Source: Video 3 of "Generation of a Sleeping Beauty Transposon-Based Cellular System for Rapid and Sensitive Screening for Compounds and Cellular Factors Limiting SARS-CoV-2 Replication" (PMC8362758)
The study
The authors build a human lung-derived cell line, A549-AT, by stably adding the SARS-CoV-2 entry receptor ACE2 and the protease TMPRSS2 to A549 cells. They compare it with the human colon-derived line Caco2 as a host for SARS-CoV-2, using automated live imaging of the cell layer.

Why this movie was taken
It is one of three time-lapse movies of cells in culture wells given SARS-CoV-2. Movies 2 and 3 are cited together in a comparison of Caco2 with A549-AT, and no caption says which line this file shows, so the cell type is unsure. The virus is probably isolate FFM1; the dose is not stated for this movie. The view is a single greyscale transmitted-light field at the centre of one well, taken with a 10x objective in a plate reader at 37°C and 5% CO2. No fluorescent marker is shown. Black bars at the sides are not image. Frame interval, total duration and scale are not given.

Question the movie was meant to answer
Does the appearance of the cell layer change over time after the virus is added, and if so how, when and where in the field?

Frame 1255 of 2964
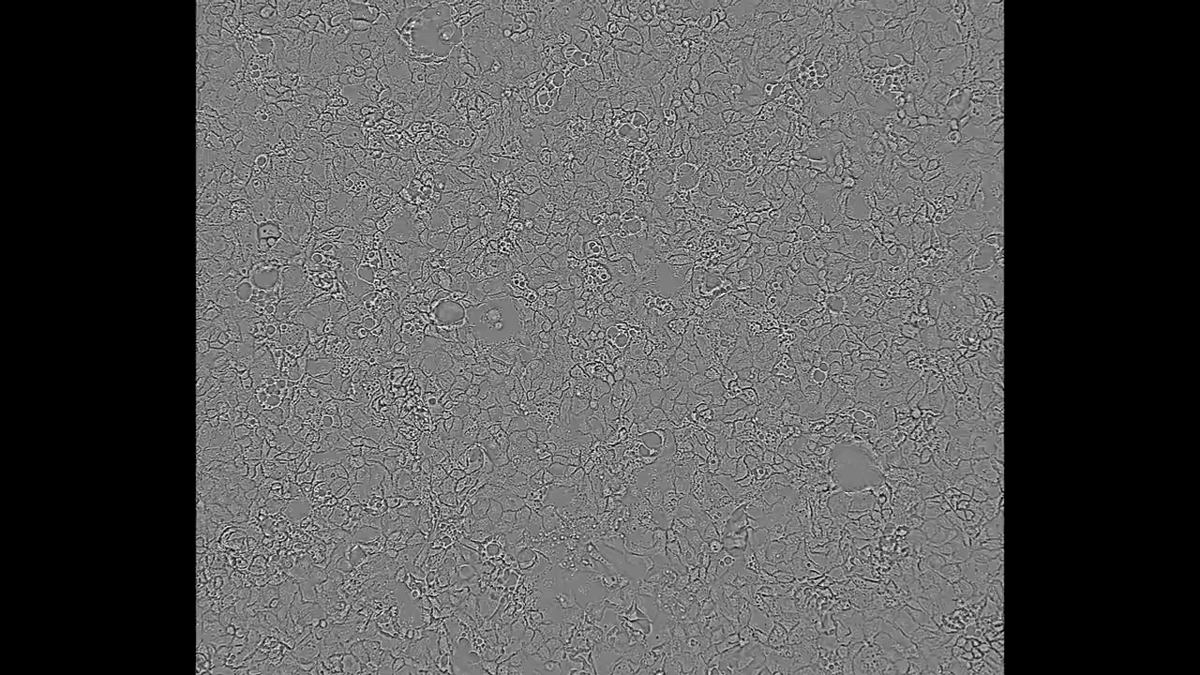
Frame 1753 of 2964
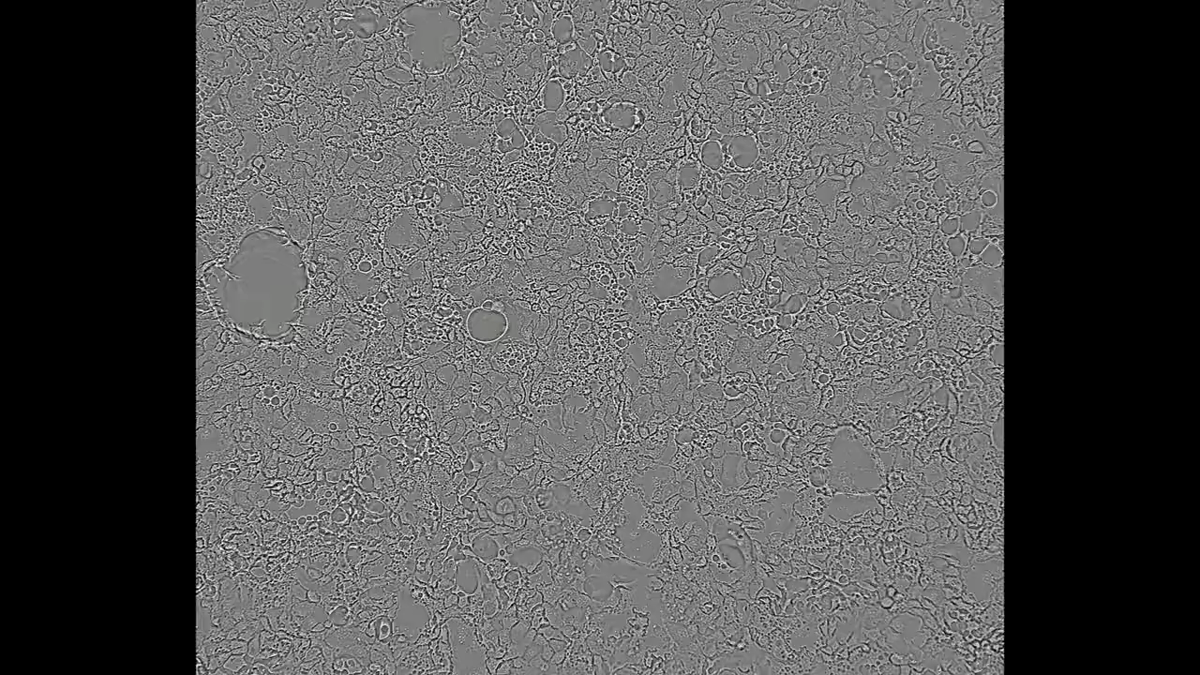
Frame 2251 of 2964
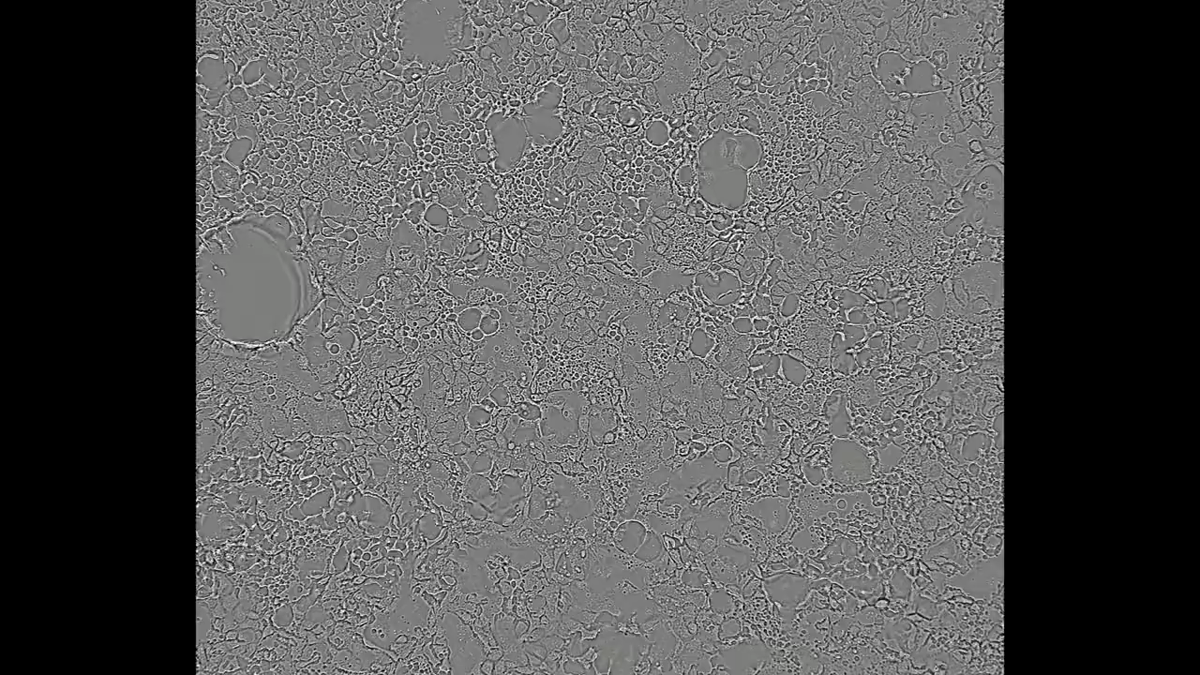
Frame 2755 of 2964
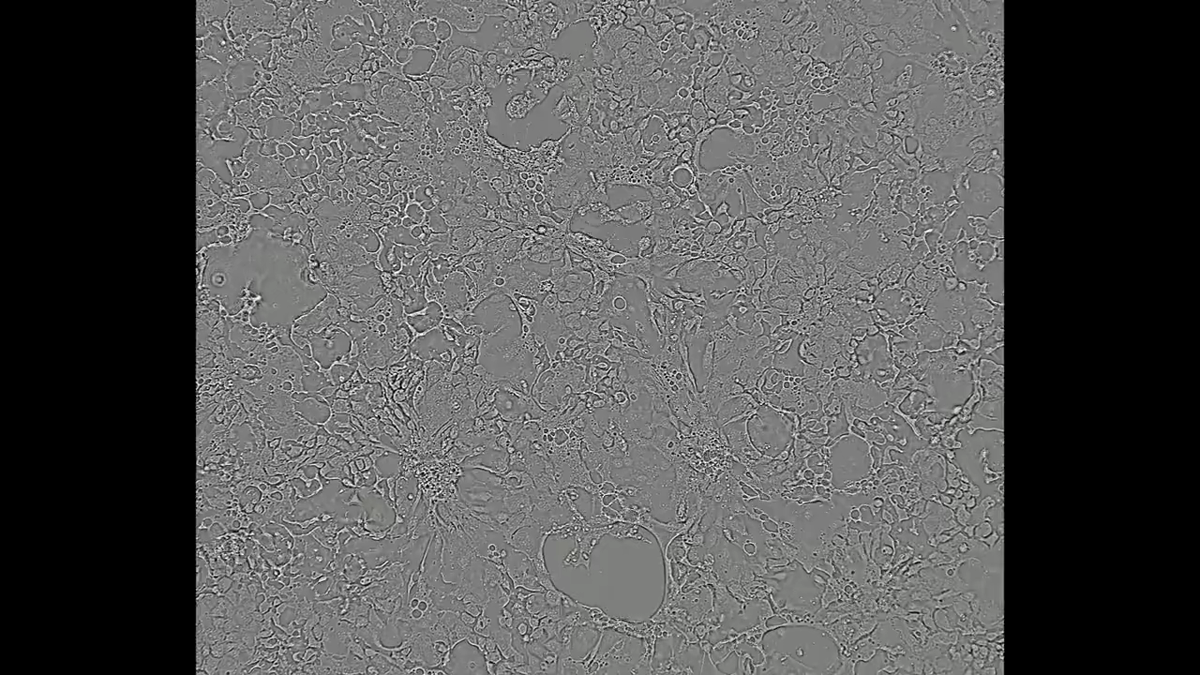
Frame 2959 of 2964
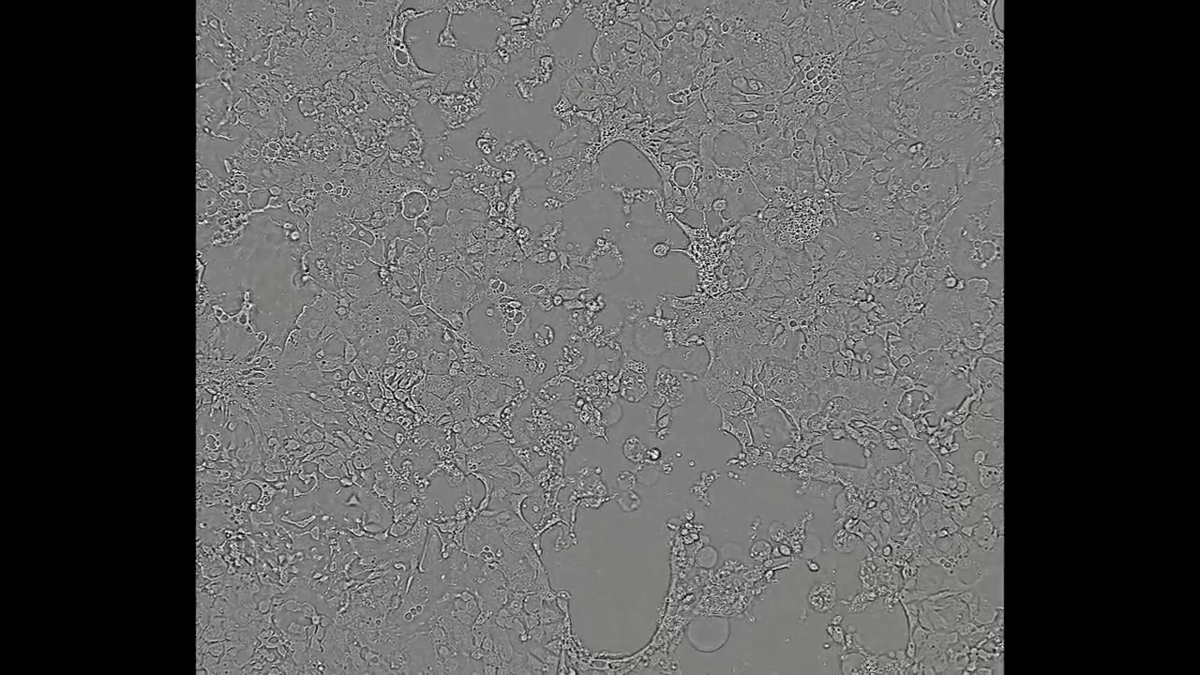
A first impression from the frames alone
Cells align radially toward a hub before a tear opens there. Seen: stretched cells point toward a granular hub by frame 2620-2755. A clean-edged gap is present beside it at frame 2789 and has joined larger spaces by 2874, with taut cords and recoiled rims. Inference: contraction of a dying, aggregating or fused cluster may load its neighbours and choose where the sheet breaks, so uninfected neighbours could be lost mechanically. The alignment would then predict tears before they open.

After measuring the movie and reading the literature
Inward-pulling hubs often become holes in one layer
In one filmed layer of virus-exposed cells, star-shaped hubs drew their surroundings inward and 6 of 9 distinct hubs later had a new hole at or beside them, though what causes this was not tested and it did not clearly repeat in two other movies.

No test of cause could be run: there is no myosin inhibitor, no marker of infection, fusion or death, and no mock-infected movie. Two tests of generality were run and mostly failed: radial alignment does not predict tears across the field, and convergence predicts gaps in only one early window in each of Videos 1 and 2.

What is seen is still clear. Late in this movie cells gather into star-shaped hubs and several become holes. At the described hub, near x=710, y=455, cells point at a common centre by 2591-2601. The centre is granular by 2716-2771, a clean gap opens at its upper edge at 2781, takes the core by 2796, and joins the lower cavity by about 2850. Flow was inward at every step from 2401 to 2741, then reversed to outward at nearly twice the speed. Inward pull followed by recoil suggests released tension, but this is inference.

Four other hubs in the same movie also turned from inward to outward flow with a hole at or beside them, two of them only briefly or weakly. Of nine distinct convergence sites away from old gaps, six had a new gap within 25 pixels by the end, against 2 of 10 divergence sites and a base rate of 0.25. Dropping one edge-affected site leaves five of eight; three sites never opened. With the described hub masked, convergence predicted later gaps (AUC 0.76, p=0.005).

Counting against this: everything comes from one well and the late windows were chosen after viewing; convergence predicted nothing before about 2560; speed alone predicts as well; 5 of 27 settings were not significant; and several gaps opened where convergence was low.

The interpretation is partly supported. Inward flow comes first and often marks where the layer fails. But the hole usually takes the hub itself, so death or detachment of the clump may be the trigger, and loss of uninfected neighbours is not shown. In Videos 1 and 2 contracting masses survive as cords while holes open beside them. Dome-like cavities here would suit Caco2, but the cell line is not stated.

The paper reports syncytia, lysis, confluency and roughness; Figure 5C shows a spiky granular cluster; nothing on flow or hole siting was found. The nearest opened work is rupture of spike syncytia and stress-driven holes in uninfected sheets. What remains new is the siting, in one layer. Myosin inhibition with viral and death reporters, beside a mock well, would decide.

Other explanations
1. Clump shrinkage then death: condensing cells give inward flow, then lyse or detach and leave a hole, with tension incidental. For: cores break into rounded debris; speed predicts as well as convergence. Against: spokes tens of pixels long and outward recoil. About 25%; overlaps with the leading account and not separable here.
2. Domes or thin patches rupturing: smooth round cavities are common, one on the left collapses at about 2326-2341, smoothness and nearness to old gaps predict. Against: the described hub tear starts in a textured area; old gaps excluded by 30-50 px in a check. About 12%.
3. Artefact of motion, focus or flow near edges, including the 2586-2591 jump. Against: gaps plain by eye, windows after the jump still predict, shifted-map null. About 5%.
A separate doubt, not exclusive of these: the change may not be viral (overgrown or starved layer). No caption identifies the file and no mock movie exists, so this stays open.

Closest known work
Nearest opened: PMC8384103 (keyword passages): HeLa spike/ACE2 syncytia filmed growing and finally rupturing with pyroptotic death. Same: a mass ends in rupture. Differs: no sheet mechanics or inward flow in the passages read, and here fusion and pyroptosis are not shown.
Also opened: PMC13469578 (keyword passages): model of spontaneous holes, citing MDCK experiments by Sonam et al. (PMC7614076, not opened), where alignment defects concentrate stress and start holes. Same: local stress and cell alignment before holes. Differs: uninfected, paired +1/2 defects and spiral flow, no granular convergent hub.
Abstracts only: PMC11525174 (monolayer rupture strength, no infection); PMC8514103 (RAS monolayer contracts to an aggregate); PMC10066035 and PMC9257086 (mechanical extrusion of infected cells); PMC11852777 (measles infectious centres detach en masse).
Left as new: only the within-movie siting, in one virus-exposed layer, of late holes at places of earlier inward flow.

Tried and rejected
Radial-order map as predictor: failed (AUC 0.36-0.59). Convergence before about 2560: failed (AUC 0.11-0.49). Convergence as a rule in Videos 1 and 2: one early window each, chance otherwise, uncorrected. Speed as the simpler predictor: as strong overall, not excluded as the main correlate. Fine-scale settings: 5 of 27 not significant. The count of 7 of 10 hubs was cut to 6 of 9 (duplicate) and 5 of 8 (edge site). Hub near (822,320) kept its form to the end. First shift-null run crashed on a window without gaps and was rerun. The late windows were chosen after seeing the movie.

